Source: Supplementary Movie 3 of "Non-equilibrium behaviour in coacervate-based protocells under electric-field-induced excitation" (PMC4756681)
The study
The authors make membrane-free droplets (coacervates, used as simple protocell models; no living cells) by mixing positively charged poly-L-lysine (PLL) with a short negatively charged single-stranded DNA (21 nt) at about 1:1 charge ratio in a glass microfluidic channel. They then apply electric fields of various strengths along the channel and film the droplets.

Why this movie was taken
It is one of a series at increasing field strength; this one is at 40 V/cm. PLL carries FITC (green) and the DNA carries Cy5 (red), so droplet material containing both can look yellow to orange. The confocal fluorescence is combined with a greyscale optical image. Single panel: the channel (80 µm wide, 25 µm deep) runs vertically, with a line of droplets inside it. The recording covers 75 s, played at 5 times real speed and 5 frames per second, so about 1 s per frame. No clock is printed, and it is not stated whether the field is already on in the first frame. Scale bar 50 µm.

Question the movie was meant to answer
What, if anything, happens to the droplets' interior, size, shape and position at this field strength?

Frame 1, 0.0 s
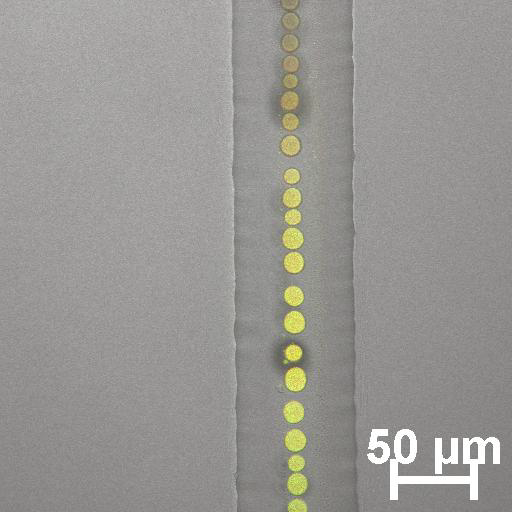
Each droplet is a membrane-free coacervate, a liquid phase that forms when cationic poly-L-lysine (PLL) pairs with short anionic DNA strands. Pairing releases small counterions, and the hydrated polymers condense while their contacts keep breaking and re-forming, so molecules can rearrange inside and, in principle, exchange with the dilute solution. Surface tension keeps such a liquid round. A field along the channel pulls PLL and DNA in opposite directions, and could also drive ions, fluid flow and whole droplets carrying net surface charge. The experiment asks whether 40 V/cm is enough to overcome this cohesion by moving, stretching or fusing droplets, or by opening fluid-filled vacuoles within them.

At present the droplets look like intact, mixed condensates. About twenty sit in single file, mostly 9 to 14 µm across and nearly circular. FITC-PLL and Cy5-DNA signals overlap throughout each one, with no resolvable vacuoles or polarised halves; the fine speckle is probably detector noise. Several neighbours nearly touch but remain separate, and one has a tiny, apparently PLL-rich satellite beside it. The gradual change in brightness and hue along the line probably reflects uneven illumination or focus, so it is weak evidence for differing composition. One frame cannot show whether the field is already on.

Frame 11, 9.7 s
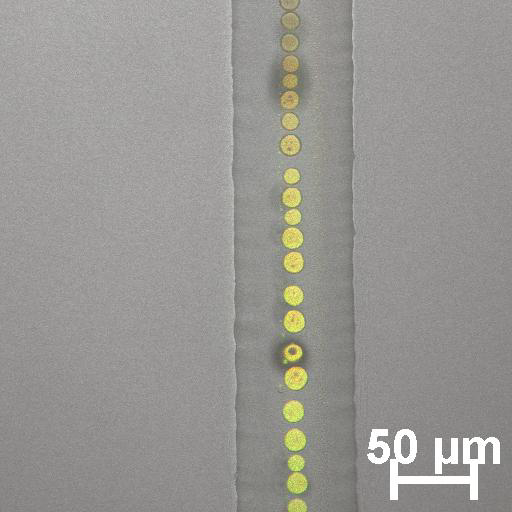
The field has come on, polarising the droplets and then opening them from the inside. Between about 3 and 5 s, Cy5-DNA signal shifts toward the far end of the line and FITC-PLL signal toward the close end, leaving a contrast of roughly 10% between channels at each side. Opposite pulls on DNA and PLL would do this, with the anode probably at the far end, although a local pH change dimming FITC could contribute. From about 6 s a large out-of-focus body, until then still, drifts some 10 µm toward the far end, carried by its own charge or by flow.

After about 5 s, the droplet with the small satellite opens a central vacuole, which widens to roughly 4 µm by 9.7 s. This cavity has lost both the FITC-PLL and Cy5-DNA signals, which suggests it is polymer-poor fluid enclosed by a coacervate shell. Several larger droplets develop small dark or DNA-tinted spots, probably younger vacuoles, while many of the smaller ones still look uniform.

The field probably upsets local charge balance and loosens pairing, so that water and ions collect in pockets. Local heating could contribute. Droplets stay round, unfused and almost in place, without measurable swelling, so surface tension still controls their shape.

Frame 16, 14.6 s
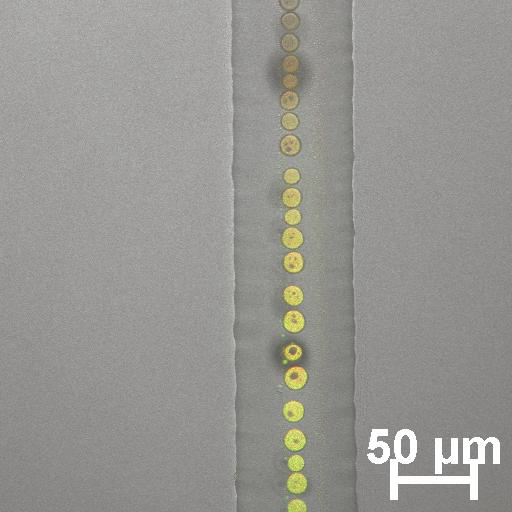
The first vacuolated droplet has emptied and begun a second cycle. Its roughly 4 µm vacuole disappears within about a second after 9.7 s, PLL and DNA signals fill the interior again, and by 14.6 s a new cavity has regrown to similar size. Slow filling followed by sudden loss suggests the vacuole reached the surface and burst its fluid into the channel, after which the liquid shell sealed. In enzyme-driven DNA droplets, vacuoles likewise grow and pop on reaching the interface (PMC10275875). The burst itself falls between frames here, so drift out of the optical section remains possible.

Elsewhere the spots have matured into vacuoles. The adjoining larger droplet now has one off-centre cavity of similar size, while others hold several small ones, as expected if they nucleate separately before merging. Most of the smallest droplets stay uniform, perhaps because excess fluid escapes across their shorter radius before a cavity can form. Droplets remain round, unfused and in place, so the field's visible effect on them is still mainly internal.

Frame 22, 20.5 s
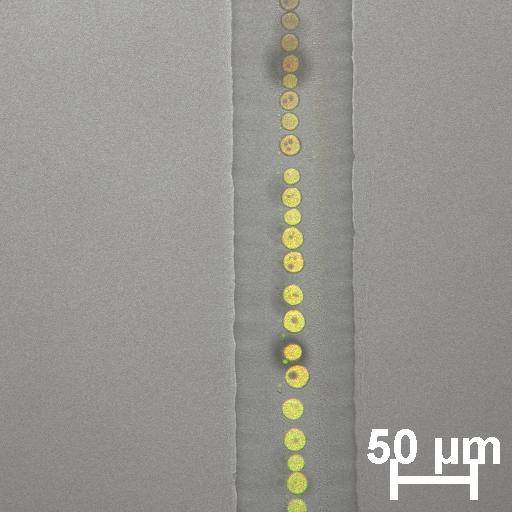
The vacuole cycle now looks like a repeated behaviour rather than a single accident. The first vacuolated droplet loses its cavity again, between 19.5 and 20.5 s, and PLL and DNA signals once more fill its interior. Its cavity also shrank just after 14.6 s and then regrew, so it may have emptied twice. A droplet two places along has lost its small off-centre vacuole too, without visible rupture. Loss from more than one droplet favours expulsion through a surface that quickly reseals, although drift out of the optical section is still possible.

The droplet on the other side of the first one replaces two small vacuoles with one central cavity, as expected if they coalesced in the liquid. The large adjoining droplet keeps its vacuole, and others retain several separate ones. Continued field-driven loosening of PLL–DNA pairing probably keeps refilling these pockets, while surface tension closes the shells. Droplets remain unfused, nearly round and almost stationary.

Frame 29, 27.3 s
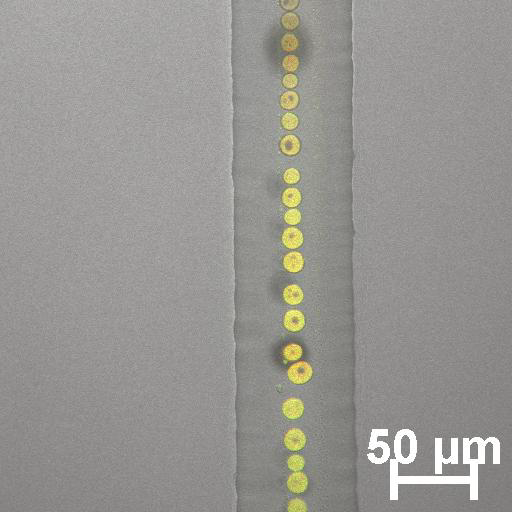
The droplets now show both halves of the vacuole cycle, with small cavities merging and mature ones emptying. In the large droplet nearer the far end of the line, three separate vacuoles become a single off-centre one between 20.5 and 23.4 s. This is the clearest evidence so far that the interior is liquid enough for pockets to meet and coalesce.

The large adjoining droplet loses its vacuole within about a second of 20.5 s, and a new one appears by 25.3 s. Another droplet loses its several cavities between 21.4 and 22.4 s, including one near its surface, which supports expulsion through the edge. The first vacuolated droplet refills and empties again by 26.3 s. Slow filling and abrupt loss thus recur, out of step between droplets, so each probably vents when its own cavity reaches the surface.

The large adjoining droplet has also shifted about 3 µm, obliquely toward the far end, to lie against the first one and become slightly oval, without fusing. The out-of-focus bodies drift toward the same end, so movement of the whole droplet by the field or by flow probably contributes, alongside recoil or electrical attraction.

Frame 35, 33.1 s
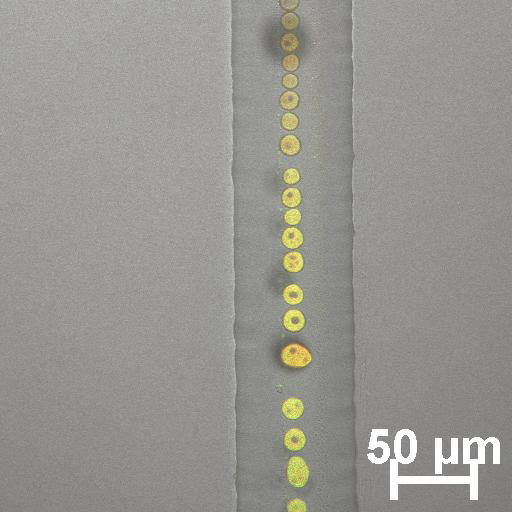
Whole droplets now merge as well as vacuolate, probably because of the field, since what appears to be the same line kept every droplet separate throughout the 30 V/cm recording. The first vacuolated droplet refills by 30.2 s and loses its cavity by 31.2 s while still separate from the large droplet against it. By 32.1 s a broad neck joins them and the large droplet's cavity has gone. By 33.1 s they form one blunt, pointed oval of about 18 µm with two small vacuoles. A second pair, nearer the close end of the line, merges between 32.1 and 33.1 s into an oval elongated along the channel.

Rounding up within seconds shows fluid coacervate pulled together by surface tension. The first pair touched for several seconds beforehand, so draining the film between them was probably the slow step. Attraction between field-polarised droplets could thin it, and venting could have disturbed it. Most close neighbours remain separate.

Elsewhere, two pockets coalesce into one central vacuole. The large far-end droplet's single vacuole behaves differently: it fades almost in place from 30.2 to 33.1 s, without reaching the visible edge. It may be losing fluid through its shell, or leaving the optical section. Near the second pair, a droplet that had emptied by about 16.6 s forms new pockets and its neighbour's small central cavity enlarges.

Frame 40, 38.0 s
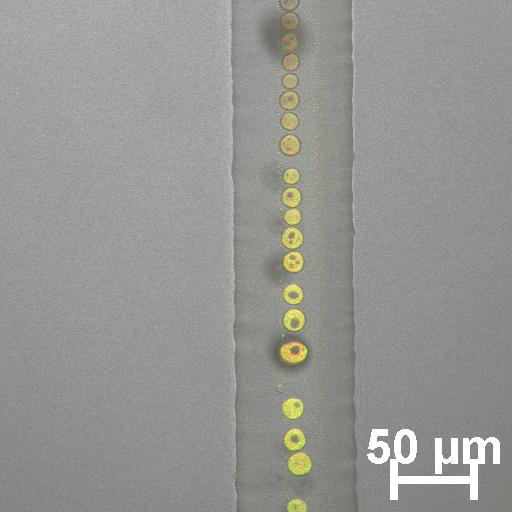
The merged droplets resume the vacuole cycle or relax like simple liquids, so fusion has not shielded them from the field. The first keeps several vacuoles after fusing, loses its largest between 35.1 and 36.0 s, then grows a new central cavity of about 5 µm by 38.0 s. Its larger volume evidently still fills and, probably, vents.

Surface tension turns the second merged droplet into an almost uniform sphere of about 14 µm within roughly 3 s. It also shifts some 4 µm toward the far end, to lie almost against its vacuolated neighbour. This is the direction of the earlier large droplet's shift and of the drifting out-of-focus bodies, so transport by the field or by flow probably adds to fusion recoil and electrical attraction. The first stays oval across the channel despite losing its point; adhesion to the channel or attached material may hold it out of round.

Elsewhere, filling continues: the droplet beside the first merged one has a larger cavity now displaced toward its surface, possibly close to venting, and multi-vacuole droplets show clearer, still-separate pockets. Cavities sit off-centre in differing directions, so no single field-aligned drift of the cavities is evident.

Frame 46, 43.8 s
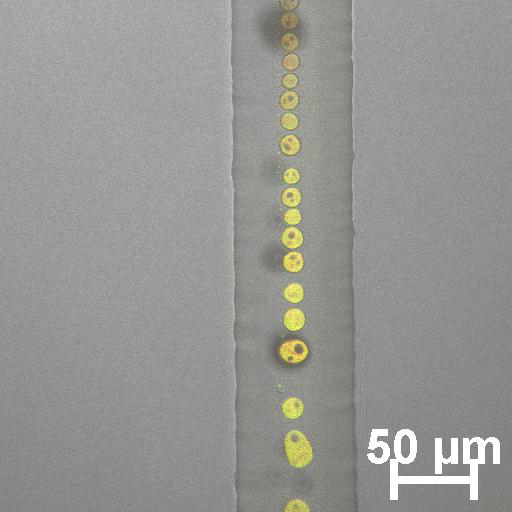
Venting and fusion now appear as separable processes. The first merged droplet and its neighbour both lose their cavities between 38.0 and 39.0 s, the neighbour's from near its surface, as I had suspected. In the next droplet along, the cavity moves from the centre to the edge by 40.9 s and is gone by 41.9 s, with PLL and DNA signals filling the interior. This sequence strongly favours expulsion through the surface over drift out of the optical section.

The merged droplet refills fastest: small pockets appear by 39.9 s, and a cavity of about 5 µm plus a smaller one is present by 43.8 s, probably enlarged by coalescence. Both vented neighbours remain nearly uniform.

The second merged droplet presses against its vacuolated neighbour for several seconds, then fuses with it between 42.9 and 43.8 s into an oval about 23 µm long. The neighbour's vacuole survives at one end, so fusion does not require venting. Their contents have not yet relaxed into a sphere.

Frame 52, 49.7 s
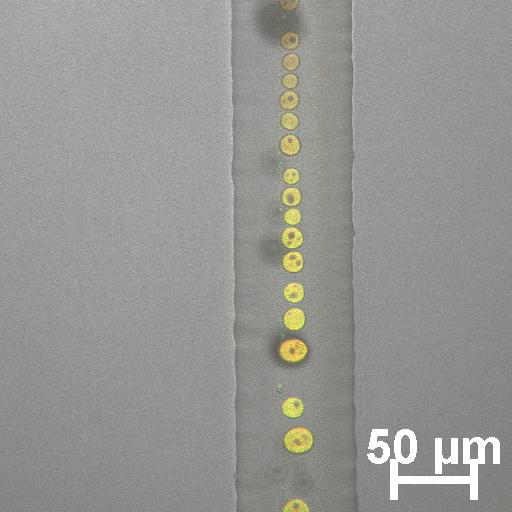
The largest droplets cycle fastest, with fresh vacuoles forming soon after each loss. The first merged droplet loses both cavities between 43.8 and 44.8 s, regrows one near its side, and loses that between 47.7 and 48.7 s. The refill takes about 3 s, whereas its two vented neighbours stay nearly uniform for several seconds; only the farther one has a distinct cavity by 49.7 s. A longer path for fluid escape may favour vacuoles in bigger droplets.

The newest fused droplet loses its inherited vacuole by 44.8 s and relaxes within about 3 s to roughly 18 by 16 µm, showing that it remains fluid. New pockets follow by 49.7 s. Elsewhere, several pockets become one larger cavity, as expected from coalescence.

Near the far end, a droplet opens a large vacuole at 45.8 s, shrinks in section to a remnant by 46.8 s and is gone by 47.7 s. The large out-of-focus body, which has drifted roughly 45 µm along the line since the field came on and passed several droplets without taking them up, has just reached it. The droplet probably fused into this body as its shell thinned; moving out of plane is possible, and dissolution less likely at this speed.

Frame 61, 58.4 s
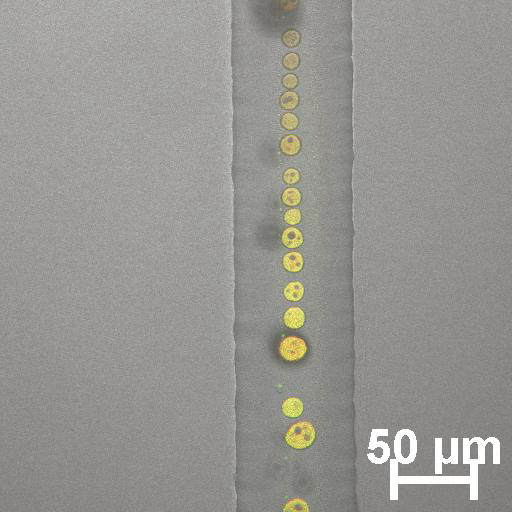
The droplets keep taking up and expelling fluid without further fusion, and the largest still turn over fastest. In the first merged droplet, the central cavity seen at 50.6 s gives way to one near the side, which is gone by 54.5 s as several fresh pockets appear. These become a single cavity of about 6 µm by 56.5 s, probably through coalescence, and PLL and DNA signals refill it by 57.5 s. The droplet also looks rounder, so any attachment holding it oval was probably not rigid.

The newest fused droplet enlarges its pockets, loses one near its edge between 54.5 and 55.5 s, then again holds more than one by 58.4 s. It becomes lopsided and shifts about 3 µm toward its smaller neighbour, narrowing the gap. This is again toward the far end, like every sizeable shift so far, so whole-droplet transport by the field or by flow is likelier than recoil alone, with electrical attraction possible.

That neighbour has held an off-centre cavity of about 4 µm since about 36 s, for some 20 s, before losing it between 56.5 and 57.5 s. Farther along, a larger droplet keeps and slowly enlarges its cavity throughout. Distance from the surface therefore probably affects timing as well as size.

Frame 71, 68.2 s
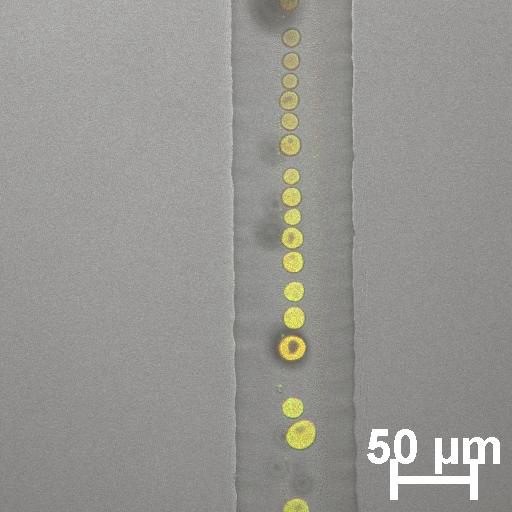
The droplets are calming down together because the field has almost certainly been switched off at about 60 to 61 s. The offset of Cy5-DNA toward the far end and FITC-PLL toward the close end collapses between 60.4 and 62.3 s, back to the level seen before about 3 s. Out-of-focus bodies that had drifted toward the far end for nearly a minute stop at the same time. The charged polymers thus lose their polarisation within about 2 s, faster than the cavities close.

Until now each droplet filled and vented on its own schedule. Over this interval most cavities along the line shrink and fade over several seconds, and few new ones replace them. The three-pocket droplet shows this best: its vacuoles dwindle from 60.4 s and are almost gone by 68.2 s, without a sudden loss. Without driving, PLL and DNA can probably pair again, while surface tension presses the trapped fluid out through the coacervate.

The first merged droplet lags behind. Its several pockets at 60.4 s become two by 63.3 s and one irregular cavity of about 6 µm by 66.2 s, so coalescence continues without obvious fresh filling. Its greater trapped volume and longer escape path probably delay recovery. The newest fused droplet keeps only a faint pocket and remains oval. The droplets stay in place and unfused, so the mergers persist while the vacuoles prove largely reversible.

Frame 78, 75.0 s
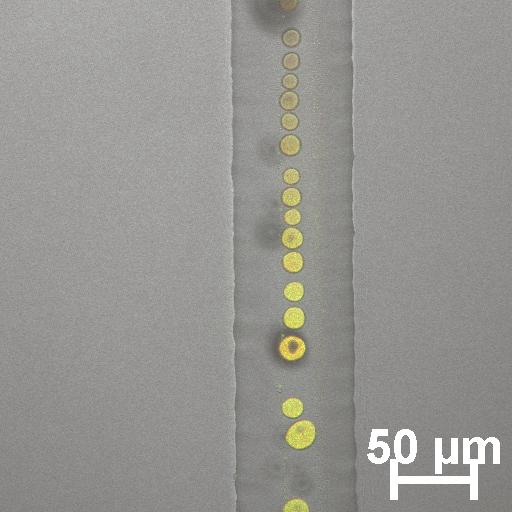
The droplets keep settling back into mixed liquids, with no new filling, bursts or mergers, which supports the idea that the field is off or much weaker. Most are now nearly uniform. In the droplet two places beyond the first merged one's immediate far-side neighbours, and in others farther along, the remaining pockets fade gradually as PLL and DNA signals return, consistent with slow fluid loss and renewed pairing.

The first merged droplet still holds one cavity of about 6 µm, only slightly smaller and less dark than at 68.2 s. Without a vent through the surface, its fluid probably has to permeate a thick shell, which is slow. The newest fused droplet keeps a faint pocket and stays oval, although surface tension rounded earlier mergers within seconds, so wall contact may be holding it. The far droplets dim without shrinking, so bleaching or focus drift is likelier than polymer loss.

At 40 V/cm, then, vacuolation is largely reversible, while fusion lastingly changes size and position.

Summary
Poly-L-lysine (PLL) and short DNA pair by charge into membrane-free liquid droplets, kept round by surface tension. At 0 s about twenty lie in single file, uniformly mixed. Between about 3 and 5 s Cy5-DNA signal shifts toward the far end of the line and FITC-PLL toward the close end, so the field has evidently come on. From about 5 s, probably because the field loosens pairing, vacuoles lacking both polymer signals open inside the droplets. Pockets grow over seconds, coalesce (20.5 to 23.4 s) and mostly vanish within about a second, after which polymer refills the interior. A cavity that moves to the edge and disappears by 41.9 s supports venting through a surface that reseals. Cycles repeat out of step, fastest in the largest droplets. Two neighbouring pairs merge by 33.1 s, and one product absorbs another neighbour by 43.8 s. A drifting out-of-focus body probably takes up a further droplet by 47.7 s. At about 60 to 61 s the polarisation collapses and drifting bodies stop, so the field is almost certainly off; most vacuoles then fade over several seconds. By 75.0 s most droplets look uniform again, but the first merged droplet keeps a cavity of about 6 µm.

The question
The movie answers it well. Within droplets, vacuoles form, merge, disappear and re-form while the polymers are polarised (9.7 to 58.4 s), then mostly fade (68.2 and 75.0 s). Size changes clearly only through fusion (33.1 and 43.8 s); single droplets do not swell measurably. Shape stays nearly round, apart from merged droplets that are temporarily or persistently oval. Most in-focus droplets move less than about 2 µm. The shifts that do occur, of 2 to 5 µm around gaps, contacts and mergers, are all toward the far end, where out-of-focus bodies travel tens of micrometres. Far-end drift suggests net negative charge or fluid flow, with the anode probably at that end. Companion recordings of what appears to be the same line act as partial controls: about 20 s at 10 V/cm gives no visible vacuoles, and 30 V/cm gives vacuoles but no mergers. Because the recordings seem to be sequential on the same droplets, field strength and history are not fully separated. The 50 V/cm recording opens with the first merged droplet cavity-free, so that cavity also recovers.

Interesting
1. Larger droplets refill faster, while several of the smallest stay uniform throughout. Fluid may escape small droplets before a cavity nucleates. I am moderately sure, because the first to vacuolate was small. Filming isolated droplets of graded sizes at constant field would test this.

2. Polarisation appears and disappears within about 2 s, whereas vacuoles take seconds to open and longer to close. The channel offset could be real separation of DNA from PLL, or FITC dimming through a local pH change. I am confident of the timing, less of the cause. Swapping the dyes, or using pH-insensitive ones, would decide.

3. Vacuoles usually vanish abruptly under the field but fade slowly after it. The contrast is not absolute, since one cavity faded almost in place from 30.2 to 33.1 s with the field on. There may be two exit routes, venting and permeation with renewed PLL–DNA pairing; in enzyme-driven DNA droplets vacuoles pop on reaching the interface (PMC10275875). Imaging faster in three dimensions and adding a tracer excluded from coacervate would separate these routes.

